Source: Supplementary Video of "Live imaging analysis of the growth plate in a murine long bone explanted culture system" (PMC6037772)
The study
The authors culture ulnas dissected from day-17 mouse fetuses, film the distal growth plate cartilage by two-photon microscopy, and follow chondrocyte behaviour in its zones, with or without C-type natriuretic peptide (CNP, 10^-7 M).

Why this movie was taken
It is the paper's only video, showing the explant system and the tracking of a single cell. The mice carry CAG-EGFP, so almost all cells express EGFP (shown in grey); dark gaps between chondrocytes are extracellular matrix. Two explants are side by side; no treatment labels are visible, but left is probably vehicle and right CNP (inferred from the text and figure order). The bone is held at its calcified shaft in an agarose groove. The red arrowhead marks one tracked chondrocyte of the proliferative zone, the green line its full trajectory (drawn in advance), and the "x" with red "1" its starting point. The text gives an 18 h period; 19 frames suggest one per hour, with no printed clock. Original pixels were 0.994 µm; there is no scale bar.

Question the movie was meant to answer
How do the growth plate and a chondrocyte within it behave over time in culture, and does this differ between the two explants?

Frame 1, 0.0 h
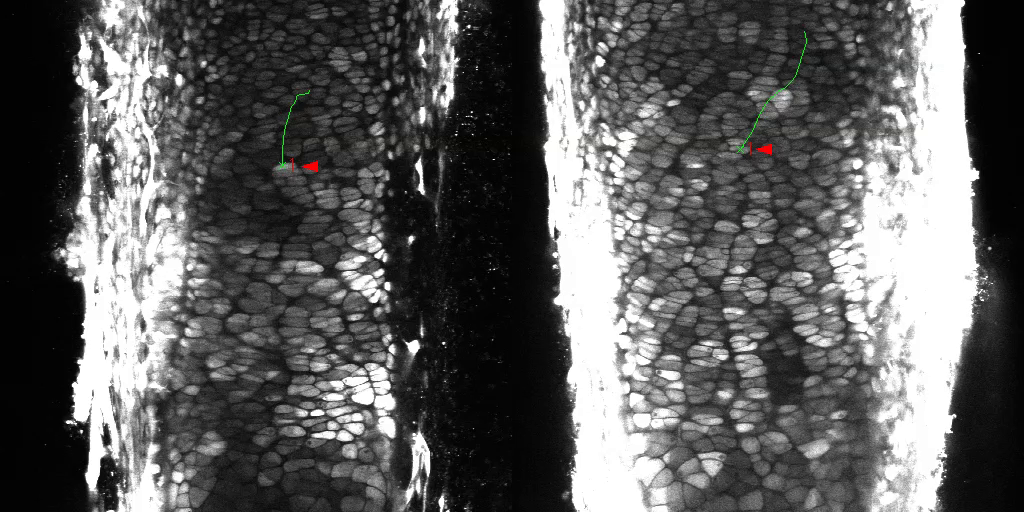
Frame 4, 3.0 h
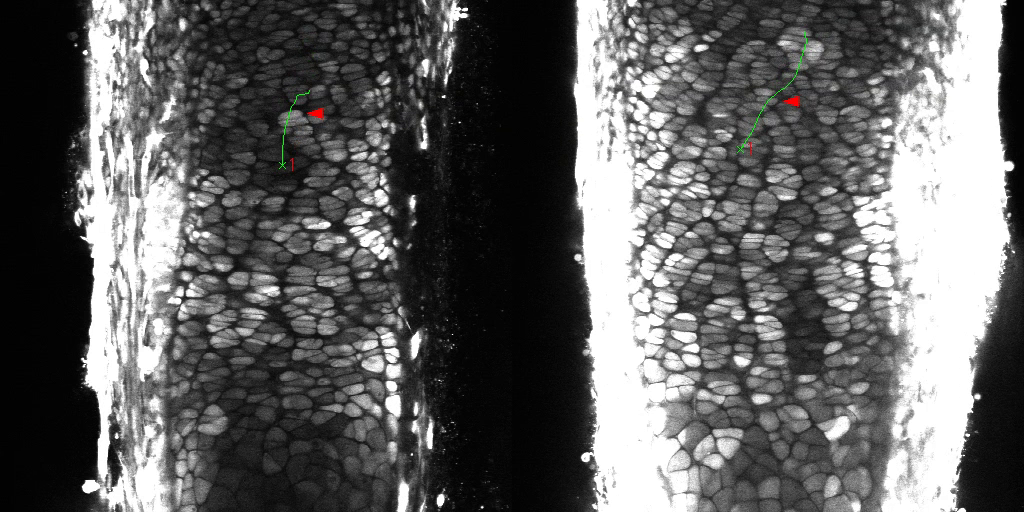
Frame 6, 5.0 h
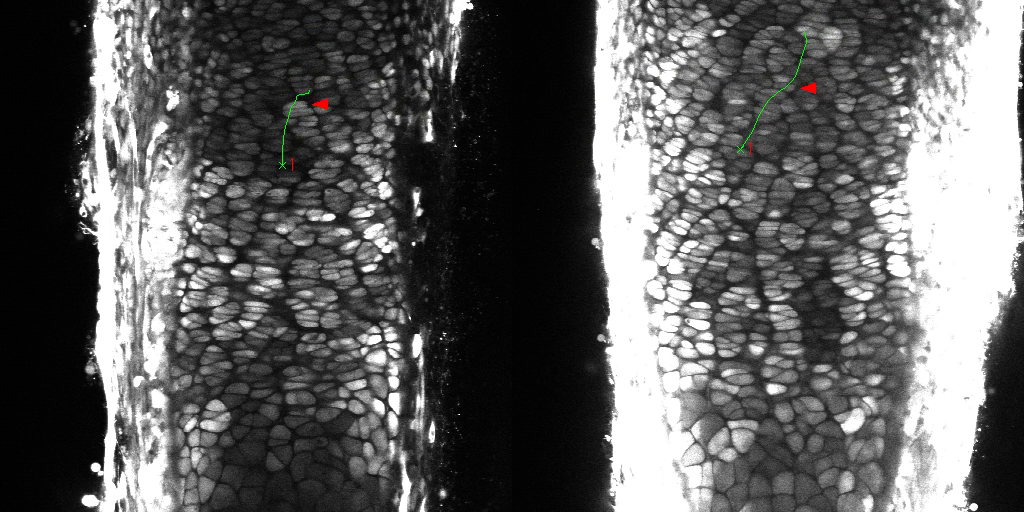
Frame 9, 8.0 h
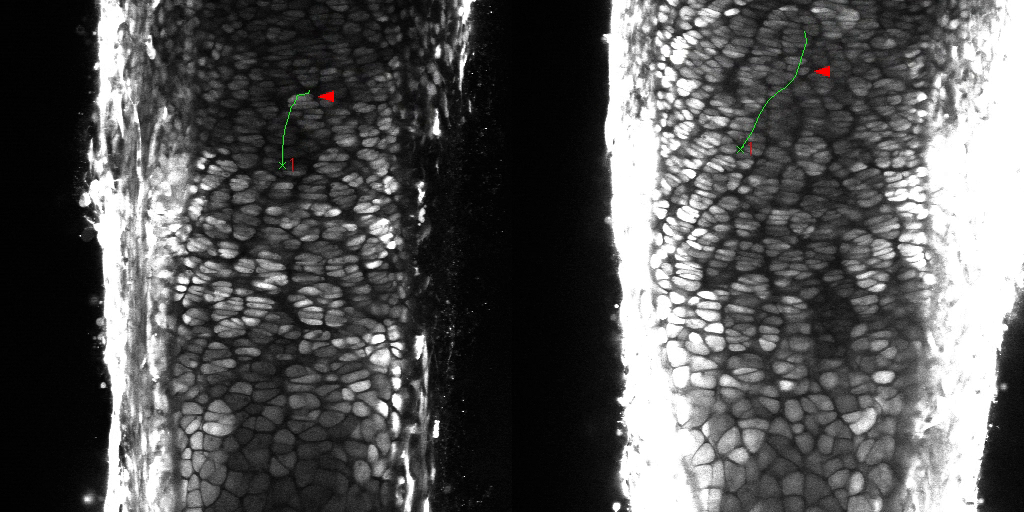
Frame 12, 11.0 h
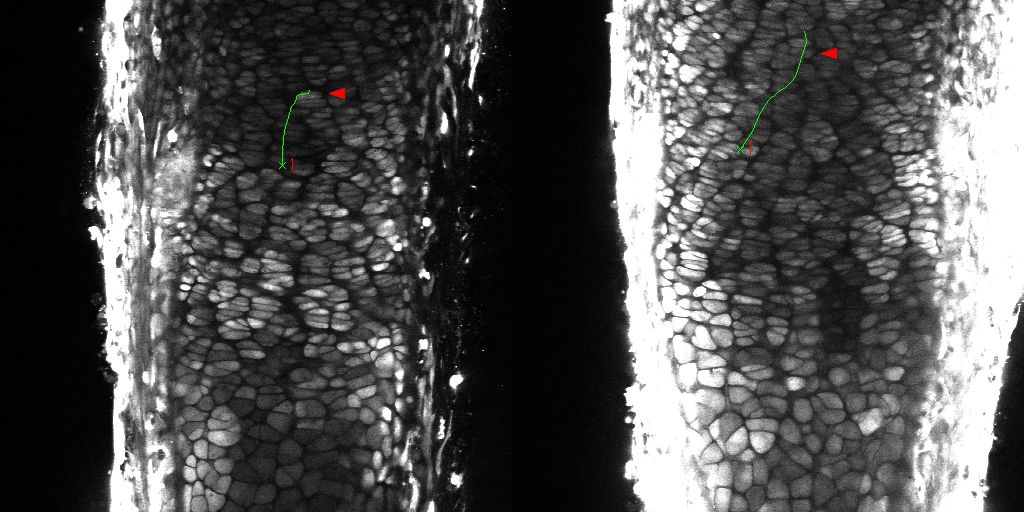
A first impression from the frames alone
The tracked cell's path misreports growth: the left plate keeps stretching while its marked cell stands still. Seen: after about 8 h the left tracked cell hardly climbs, while the large cells below it move shaftward and the piles between move by intermediate amounts. The notes measured about 30% lengthening of this segment in both explants, although the right cell climbed about 1.6 times as far. Inference: a shaft held in its groove should act as the fixed end, but on the left the epiphyseal end behaves as the fixed one. Either the shaft slips or tilts, or something resists the epiphyseal end so that growth pushes back toward the shaft. Single-cell displacement would then mix growth with explant mechanics and could create or hide a CNP difference.

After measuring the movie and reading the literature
One marked cell's path hides similar plate stretching
In two filmed mouse growth plates the cartilage in view lengthened by a similar 27-31%, although the marked cell moved 1.6 times farther in one of them, because most of that gap came from how the cartilage lower down moved and little from stretching between the cells.

A growth plate lengthens because every layer of cartilage expands, so how far one cell travels depends on what is held still. The cause of the motion described here cannot be tested in this film: the shaft is out of view and there are no fixed marks, z-stack or further explants. What can be tested is the motion itself, in one vehicle and one CNP explant.

The left (vehicle) marked cell travels 75 px, about 75 µm, in 18 h, but only 7 px in the last 10 h. In those 10 h the cartilage keeps stretching, and 58 of 58 accepted lower patches move shaftward, median 32 px. The right (CNP) marked cell travels 122 px. Yet the cartilage between upper and lower levels lengthens similarly: 29.5% and 30.9% by flow, 27.4% and 29.5% by independent patch pairs, with overlapping spreads. Of the 47 px gap between marked cells, 38 px is different motion of the lowest cells in view. So the observation is confirmed.

There are limits. Most of the left cell's travel falls in the first 4 h, when drift, settling, tilt and early expansion cannot be separated. Image matches across all 18 h are moderate, and poor in the lowest quarter of the right explant. Over the full 18 h the left lower cartilage has no net shaftward motion, so the reversal is late only.

The first reader's causes, shaft slip or an obstructed end, are only partly supported. In the left explant after 8 h the soft edges lag the centre in 48 of 49 usable tiles, which speaks against a simple slip of the whole explant. Cartilage pressing into or yielding within its collar is the likeliest reading, at about even odds. It is absent in the first 4 h, and the right explant supports it in only 14 of 27 tiles on one side, the other side being unusable.

The general warning is not new. The authors write that displacement sums everything below the cell and that the baseline may move, and they measured cell pairs for that reason (Fig 3). Chick metacarpals in the same kind of mount showed position-dependent displacement and a reversal of direction. What remains new is narrow: the pair printed in Fig 2 has similar strain in view, and in one explant the centre moves against its edge.

This does not refute a CNP effect. The paper's area data show one (Fig 5), and the lowest hypertrophic cartilage, where CNP may act, is outside the view. These two trajectories alone should not be read as a growth comparison.

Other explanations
1. Shaft slips in its groove. For: strong early whole-field motion in both explants; the authors say the baseline may move. Against, late: the soft edges do not follow the centre in the left explant (48 of 49 tiles). But soft tissue held by surroundings while the bone slips would look alike, and the shaft is unseen. About 0.3 for the late motion.
2. Stage or thermal drift. For: specks step about -37 to -42 px in 0-4 h, with low correlations before 3 h. Against, late: uniform drift gives neither a gradient along nor a difference across the bone. Likely part of the early motion, about 0.03 late.
3. Tilt or focus change. Could inflate the 7-11% apparent stretch of 0-4 h, when brightness and lateral strain also change. Late: left frame 9 against warped frame 19 is 0.70-0.87; right is 0.72-0.79 in three quarters but 0.29 in the lowest. About 0.05 late. Not tested in 3D.
4. Something resists the epiphyseal end. Agarose was removed round the ends; no contact is in view. About 0.1.
5. Separate from the left reversal: real CNP growth below the view may hold the right base steadier and account for part of the difference between explants. Untested, about 0.35.

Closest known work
Nearest: PMC6037772 (source, opened) already gives the general caveat and pairwise distances. PMC4403347 (Li et al. 2015, chick metacarpal; passages opened): same agarose-groove mount with free ends, displacement linear in position (R2 0.986), many cells moving proximally for the first 10 h and distally afterwards, and a cell-based reference. What is left as new: the decomposition for this printed vehicle-CNP pair, the late (not early) reversal in 1 of 2 explants, and the centre-edge difference in that explant. PMC10444880 (passages opened): fibula explants, chondrocyte rotation; nothing on displacement references in those passages. Searches on perichondrium or periosteum moving relative to cartilage gave no match in titles or abstracts; older work on periosteum sliding is remembered, not tested.

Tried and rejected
Specks as reference marks: weak before 3 h and failing over long intervals; none usable in the right panel. Shared jitter after 6 h: r = -0.08. Duplicate frames: none. Sideways profile as a general tracking bias: synthetic 3.6 px shift returned as 3.61-3.76 px everywhere. Three-hour jumps repeat the left profile (centre 34.7, right edge 5.9-8.8 px) but not the right one: values of +21.6, +23.7 and +31.5 px appear there at correlations of 0.53-0.55, so my earlier statement that the centre-edge difference appears in 2 of 2 explants is withdrawn. Two scripts gave no result (a check error, a check no output) and were replaced by checks.

